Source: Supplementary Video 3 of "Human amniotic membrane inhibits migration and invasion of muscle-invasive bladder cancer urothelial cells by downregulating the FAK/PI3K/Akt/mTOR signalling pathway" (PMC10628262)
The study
The authors test what preparations of human amniotic membrane (hAM) do to the migration of bladder cancer cells and normal urothelial cells in culture. The homogenate is ground hAM, filtered (pores of about 1 mm or less), containing hAM cells and intercellular fibres; the extract is the clear supernatant after centrifuging the homogenate.

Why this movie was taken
It is the normal-cell part of a set of live-imaging movies. Normal porcine urothelial (NPU) cells were grown to confluence in a culture insert; removing the insert left a cell-free gap. Three panels, left to right: hAM homogenate, hAM extract, control (culture medium only). Greyscale transmitted-light images (the methods list phase contrast); no fluorescent marker is described for these cells. 20× objective, one image every 15 min for 11 h; the printed clock runs from 0 to 11 hour. Many file frames are repeats (about 46 distinct). A scale bar is printed in each panel (appears to be 20 µm, small and hard to read).

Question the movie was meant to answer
How do normal urothelial cells look and move at the gap under each of the three conditions?

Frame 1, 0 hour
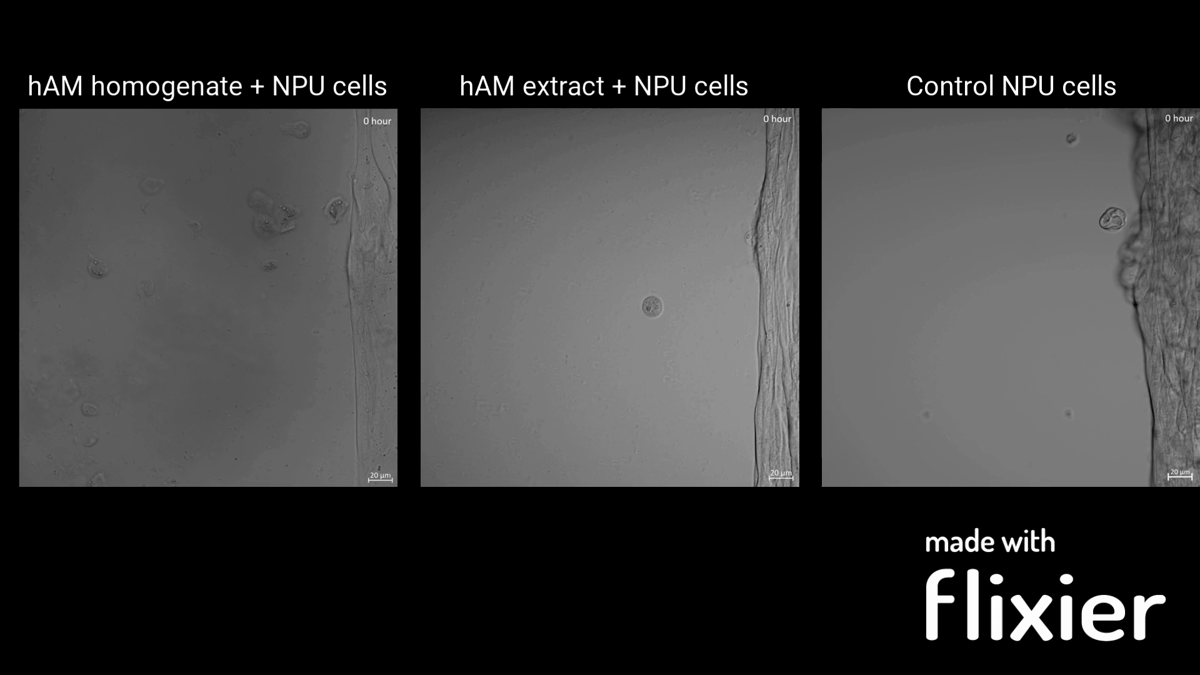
Normal urothelial cells line the bladder as a cohesive, slowly renewing sheet, tied together by adherens junctions and desmosomes. When a barrier like this is breached, epithelia generally respond collectively: cells at the free edge lose contact on one side, extend actin-driven lamellipodia, grip the substrate through integrins and pull their neighbours along. The experiment asks whether amniotic membrane changes that response, either as homogenate (soluble factors plus cells and fibres) or as extract (soluble factors alone), compared with medium.

At 0 h the sheets have only just gained a free edge and have not advanced. In all three conditions the edge is continuous, with no broad lamellipodia reaching into the gap. Under homogenate and extract, the border cells look drawn out along a fairly smooth margin, probably because they grew against the insert wall. The control margin is darker and rougher, with rounded cells bulging from it, which suggests a thicker or partly lifted edge, so the starting states are not identical.

The homogenate gap also holds scattered granular, cell-sized bodies, some clustered near the margin. They are probably amniotic cells or fragments, though detached urothelial cells cannot be excluded. The extract gap has one rounded cell, and the control gap a few loose bodies.

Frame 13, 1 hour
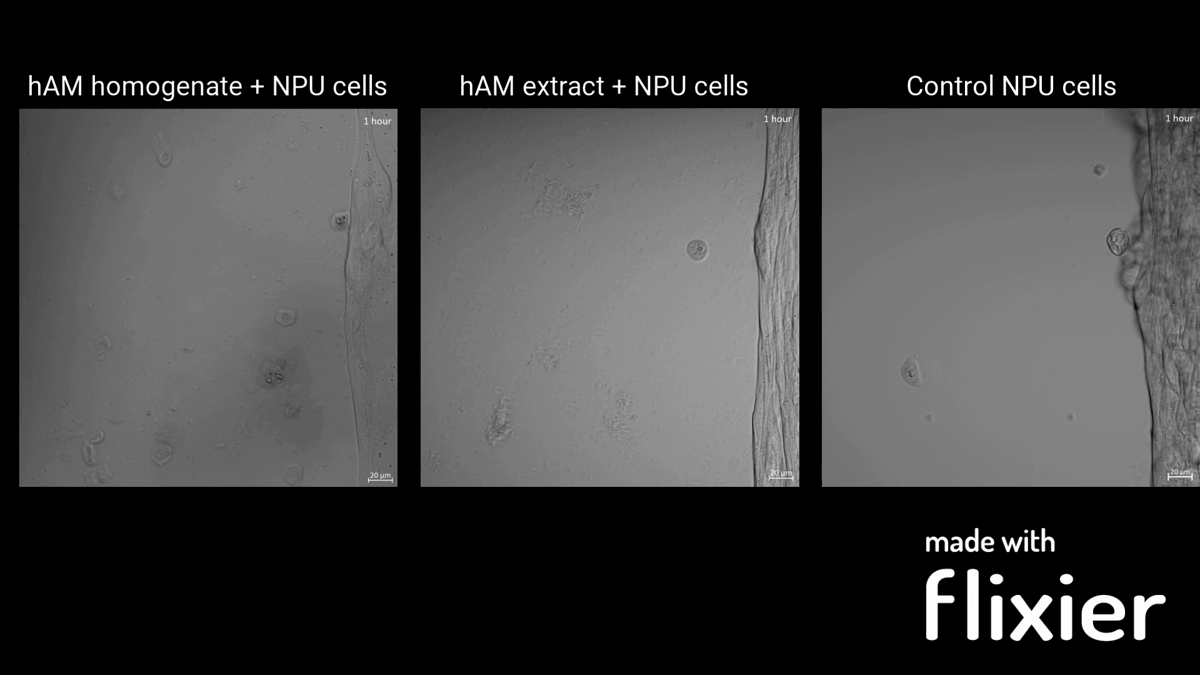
The urothelial sheets are still in the lag before migration. The clock rounds to whole hours and only two 15-min intervals have passed, so this is about half an hour after the first image. None of the three margins has clearly advanced (less than about 5 µm) or put out a broad lamellipodium, and the border cells remain drawn out along the edge. In other epithelia, cells commonly need time to polarise and build new substrate adhesions before a sheet advances, so this pause does not yet distinguish the treatments.

What moves is loose material. Most bodies in the homogenate gap have changed place or been replaced, so they are probably suspended and drifting, and their earlier clustering near the margin was transient. One granular body that lay just off the edge comes to rest against it and becomes more compact, probably caught there. The lone cell in extract shifts toward the sheet but stays round without visible protrusions, which favours drift over crawling. Granular patches now lie in the extract gap, perhaps aggregated protein or settled debris. In control, one loose cell now touches the bulging margin, and another has entered the gap.

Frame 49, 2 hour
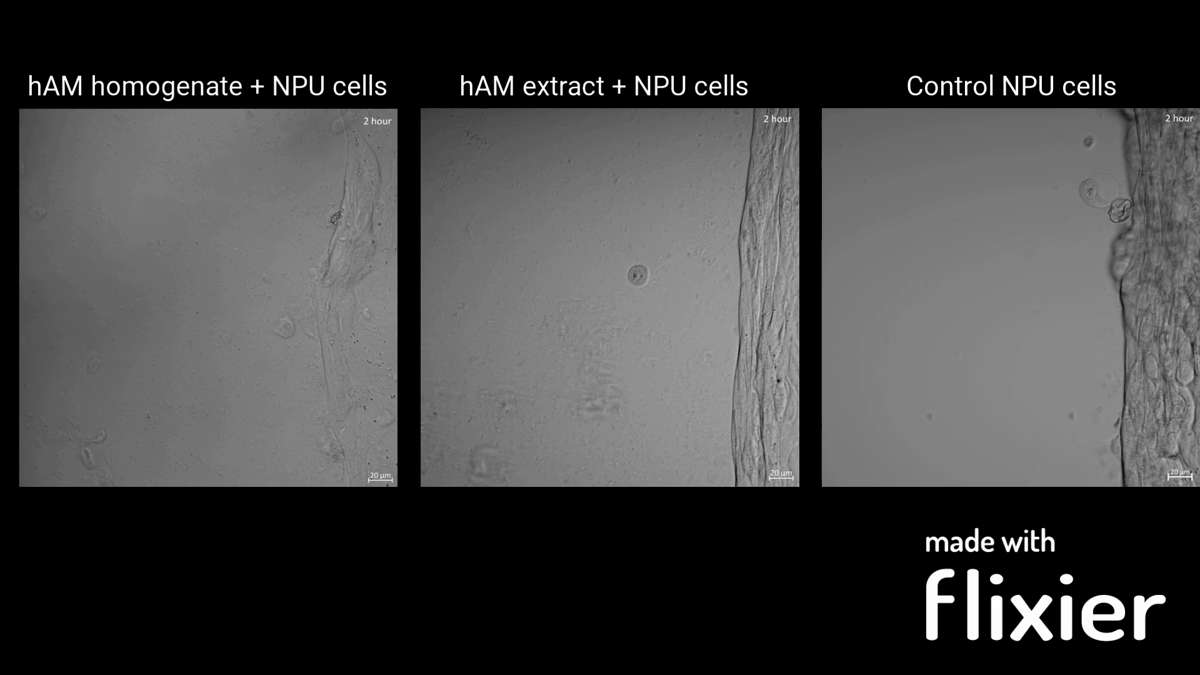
The lag is ending: all three urothelial sheets have begun to advance, by roughly 10-25 µm, and by less than 10 µm along the upper control and homogenate margins. Fixed bodies in the homogenate and control gaps stay put, so the advance there is real; extract lacks a clear reference, so field drift could contribute.

In extract and control, long stretches of margin move together without separate leader cells or broad lamellipodia, consistent with cells staying tightly joined. Traction from thin protrusions is probable, but passive spreading of a compressed or lifted edge could add to it, especially in the thick control sheet. Under homogenate the advance is uneven: one group of border cells leans forward, while the margin beside it flattens and loses its sharp outline, perhaps as cells spread. The granular body stays attached there, so it is adherent or trapped.

In extract, the lone cell now moves away from the sheet, still round, supporting drift. In control, a pale loose cell crosses about 170 µm of gap in one 15-min interval, far too fast for crawling, so it was carried to the margin by fluid; it then passes slowly along it to the other loose cell.

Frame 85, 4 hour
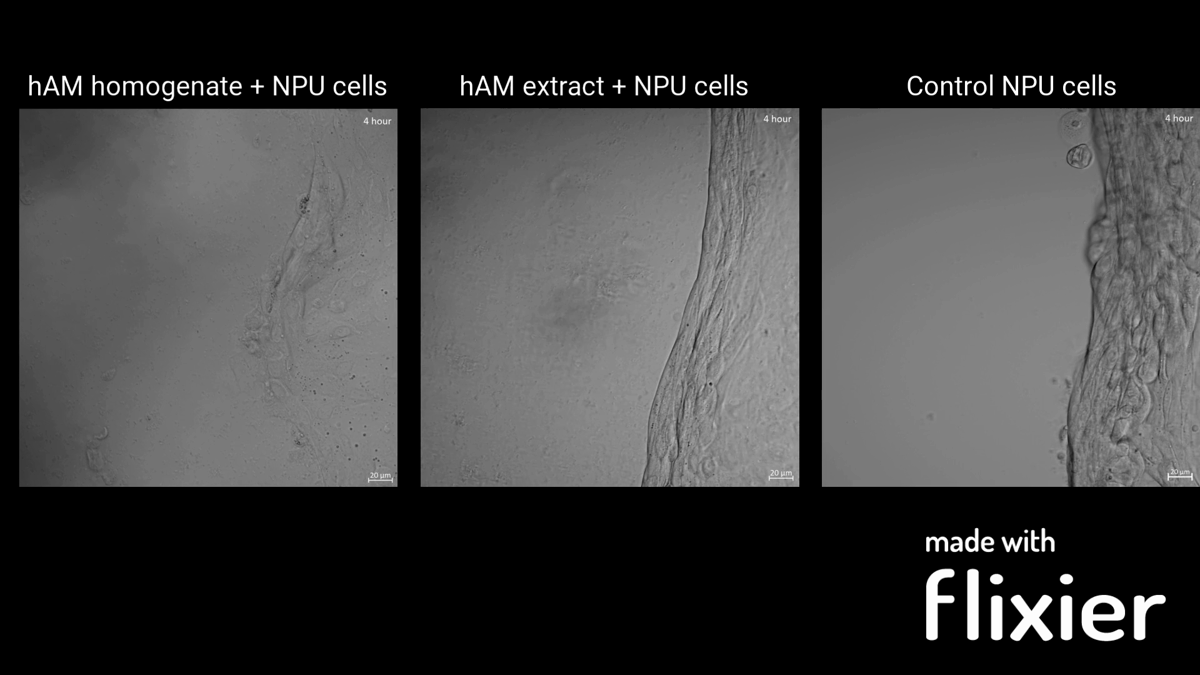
The urothelial sheets are now in sustained collective migration, with the extract sheet moving fastest. Its margin advances about 35 µm at one end of the view and 70 µm at the other, faster than before. This unequal gain argues against the field drift I allowed for, and passive spreading would more likely slow, so active traction is probably driving it.

In extract, the drawn-out border cells advance as one smooth, dense band with flatter tissue behind. They probably remain tightly joined, perhaps under shared actomyosin tension, while followers thin and spread. The control sheet advances more slowly, about 25-45 µm, and stays thick and rough. Three loose cells shift together along its margin, staying just ahead.

Under homogenate, the front gains roughly 25-60 µm against a fixed body in the gap and becomes angular, with thin, spread cells behind it. A loose granular body meets this front and then advances with it, so it may be pushed, attached or crawling. Unequal starting edges still prevent attributing these speeds to treatment.

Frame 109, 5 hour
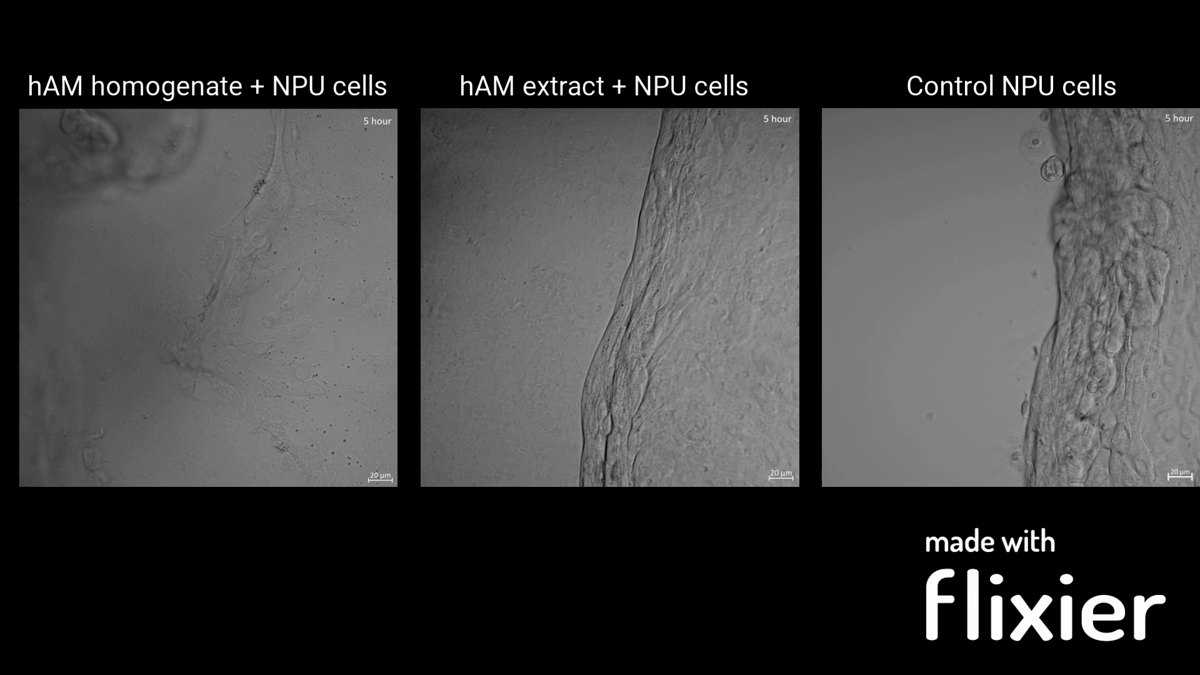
All three urothelial sheets are accelerating: in about one hour each covers nearly as much as in the previous hour and a half, or more, which supports active traction over passive release of a compressed edge. Extract advances roughly 45-60 µm in steady steps, reaching about 60 µm/h. Its border band is still continuous but frays into oblique strands toward the rear, perhaps as band cells slide apart and spread.

Under homogenate, the front sharpens into a wedge whose tip gains about 70 µm, moving nearly twice as fast late in the hour, so extract no longer clearly leads. Elongated cells fan out behind the tip and the edge becomes finely fringed, suggesting thin protrusions and local, leader-like pulling. The granular cluster stays at the tip, probably attached to it. A large out-of-focus body arrives above the gap, probably floating amniotic tissue.

Control advances about 25-40 µm as a thick band, about 30 µm/h and half the extract rate, with flatter tissue emerging behind. Its loose cells keep pace, so they are probably pushed or tethered.

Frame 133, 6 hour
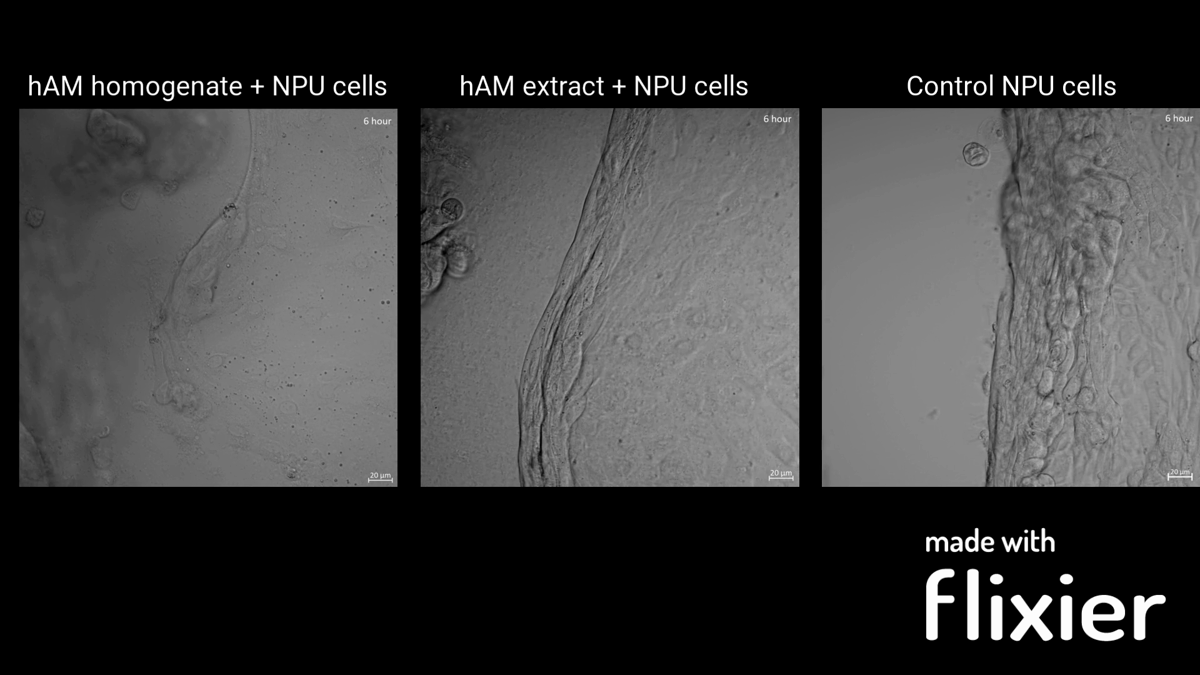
All three sheets keep migrating collectively, but they no longer change pace together. Control is still speeding up, from about 30 to about 45 µm/h, and advances about 30-50 µm. Extract has passed its fastest phase: it advances about 45-50 µm, slowing from about 60 to as little as 30-40 µm/h and partly recovering. Extract's traction may therefore be nearing a balance with the drag of following cells, a point control has not reached.

The rounded structures within control's thick band move with its margin, so the band is carried largely as a block, probably by strong junctions, while flatter cells emerge behind. One loose cell separates from this margin and moves ahead, so it is not simply pushed; being round, it is probably drifting.

Under homogenate, the wedge tip nearly stalls while its flank catches up. The narrow border spreads into a thin, smooth-edged lobe, probably as cells flatten and share the pull. The granular cluster slides along the margin, so it probably does not lead.

In extract, rounded cells enter from the far side of the gap and steadily approach the sheet. They may be the opposing margin, though a drifting clump is possible; their opposite direction argues against field drift.

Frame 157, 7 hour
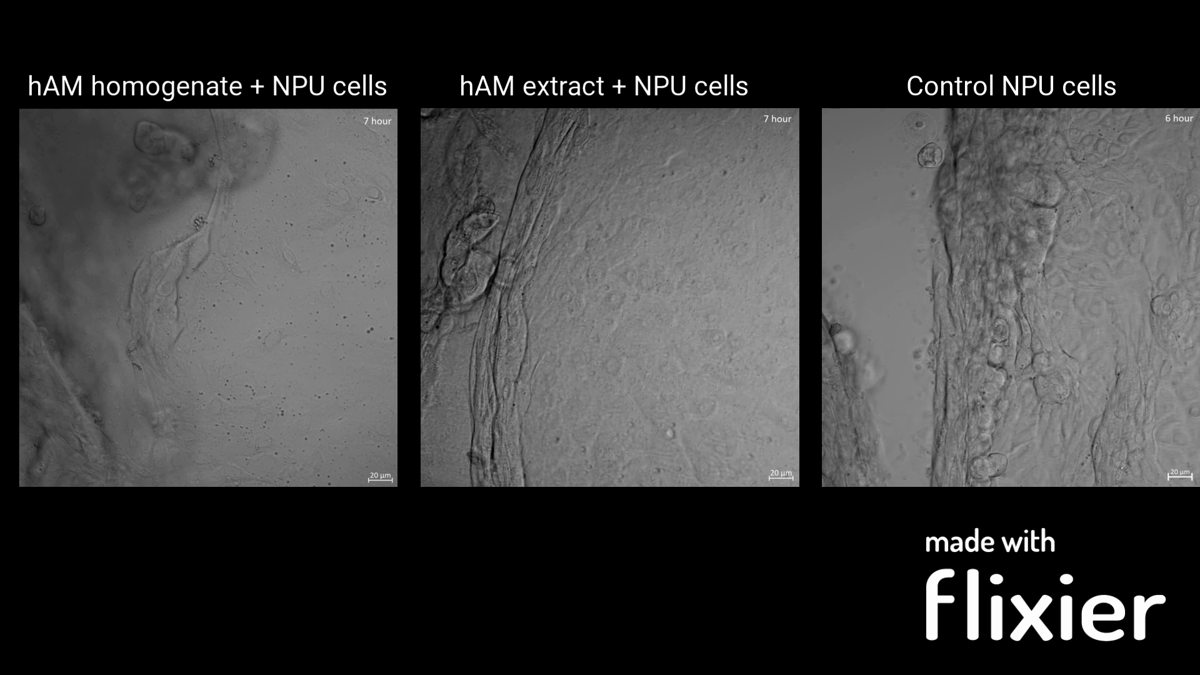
The urothelial sheets are passing from open migration toward gap closure, and extract gets there first. Its rounded cells advance, slow and touch the still-moving sheet, and darker tissue follows behind them. This favours an opposing margin over a drifting clump. Border cells bunch slightly at the contact; in other epithelia, contact stops protrusion and starts junction building, but neither is resolved here.

Extract's sheet still gains about 40-60 µm elsewhere. Control gains about 40-55 µm (its clock still reads 6 h), so it now matches extract without any amniotic factors. A fibrous, rounded-cell edge enters control's gap and moves toward the sheet, probably the opposing margin. Control's thick band closes on the loose round cell ahead of it but does not overtake it: the cell itself travels more than 30 µm the same way. That shared direction weakens the case for free drift and suggests it is pushed or tethered.

Under homogenate the thin lobe gains only about 20 µm, nearly all of it in the first half hour, and then stalls. Strand-like tissue approaches from across the gap, either the opposing sheet or amniotic material. The blurred body moves the same way, so it may be riding on that tissue rather than floating.

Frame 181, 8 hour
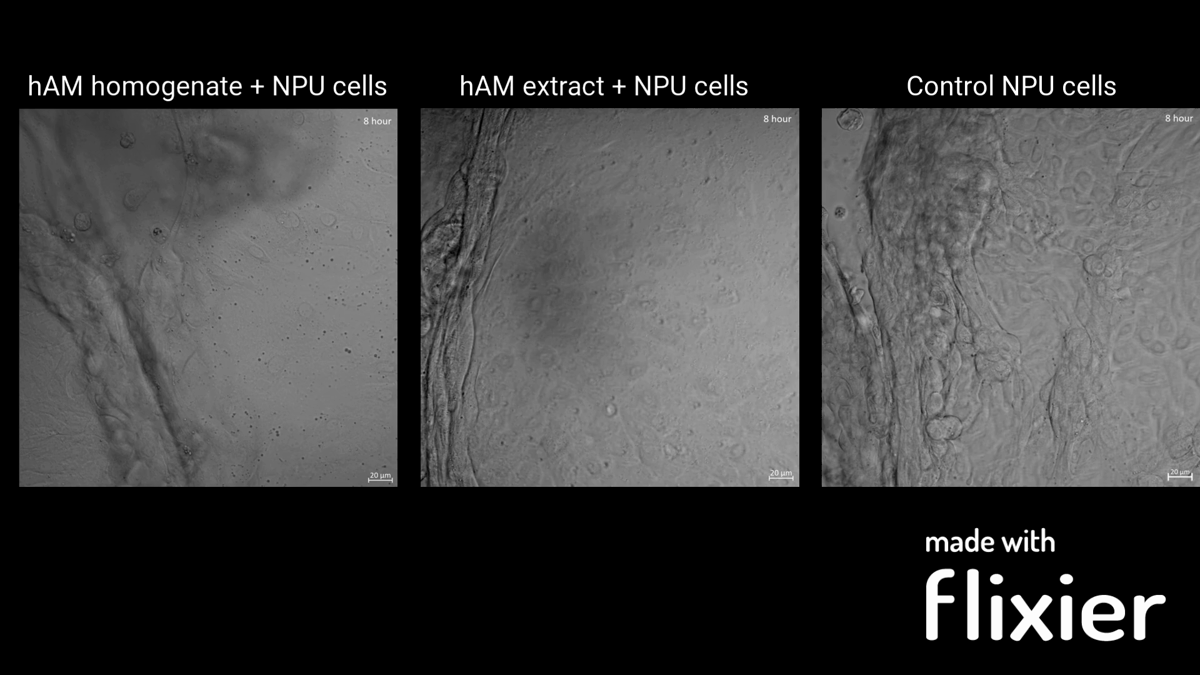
All three preparations are now closing, each by meeting an opposing sheet. In control, the thick band gains about 35-60 µm while the opposing margin advances less and slows as they meet. Contact starts at one end and lengthens, leaving a narrowing wedge, so closure proceeds zipper-like. The loose round cell again keeps pace just ahead of the band, favouring pushing or tethering over drift. Behind the band, stretched cords link it to rounded cell clusters, probably tension through intact junctions.

Under homogenate, the approaching strand advances perhaps 50-70 µm and has flat tissue behind it, favouring an opposing urothelial margin over amniotic material. It reaches the lower part of the original sheet, whose lobe gains less than 5 µm and then gives back about 10 µm as the strand arrives. This front therefore closes mainly by the other side's movement, and the gap is still open at its upper end.

In extract, the sheet moves another 25-40 µm after contact and the opposing rounded cells shift backward, as if pushed. Contact has therefore not stopped this sheet, although field drift could contribute. New junctions cannot be resolved. Control's closure without amniotic factors shows they are not required.

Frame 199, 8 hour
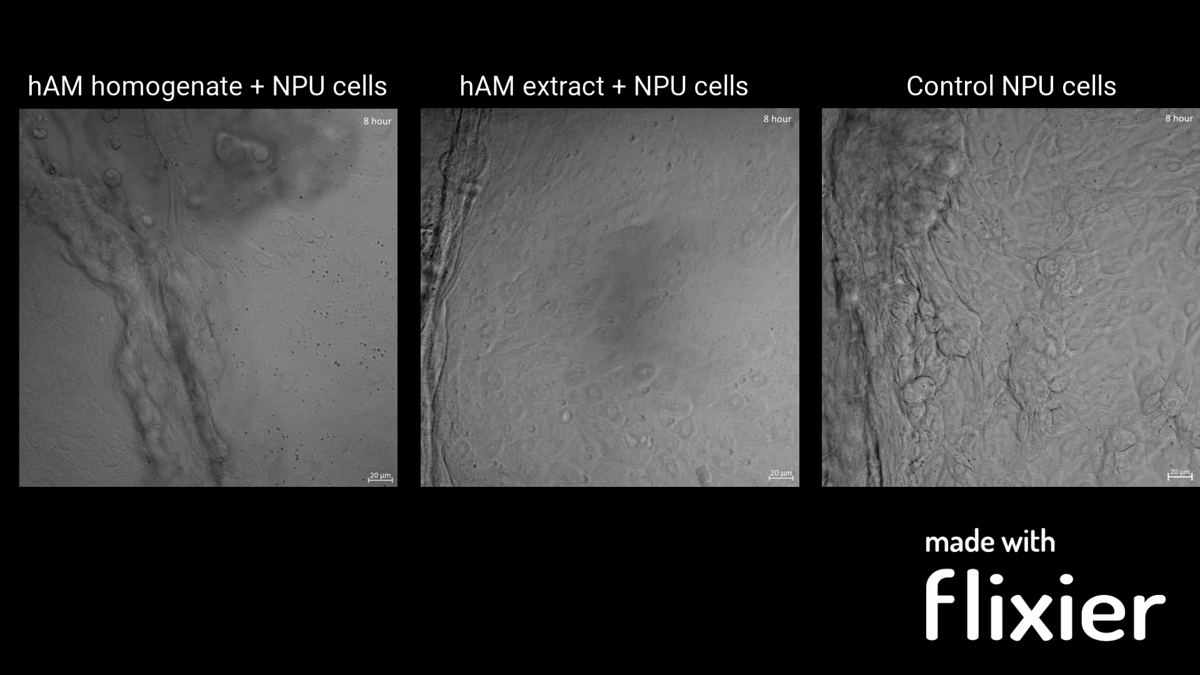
Contact slows the urothelial borders without stopping the tissue behind them. In extract, the border gains only 15-20 µm while cells well behind it move about 40-50 µm, a difference that uniform drift cannot explain. Followers are therefore closing up on the slowed seam, reversing the earlier thinning. In control, the remaining wedge closes and its loose cells disappear from view at the seam; the band moves about 15-35 µm and the clusters farther back about 25-40 µm, so its followers close up too.

Under homogenate, the opposing sheet pushes the seam about 20-35 µm into the original one, but the push fades with distance. Tissue just behind the seam shifts back 10-20 µm, while specks and nuclei more than about 100 µm behind barely move or still travel 5-15 µm toward the seam. The original sheet is thus being compressed near the seam, not carried back as a whole, and field drift cannot produce opposite directions. In MDCK sheets, boundaries between identical tissues move down cell-density gradients (PMC9276766); whether density drives this seam is a guess.

Homogenate closure is incomplete: rounded cells still lie in an open pocket at the upper end, roughly 70 µm wide. Junction formation remains unresolved.

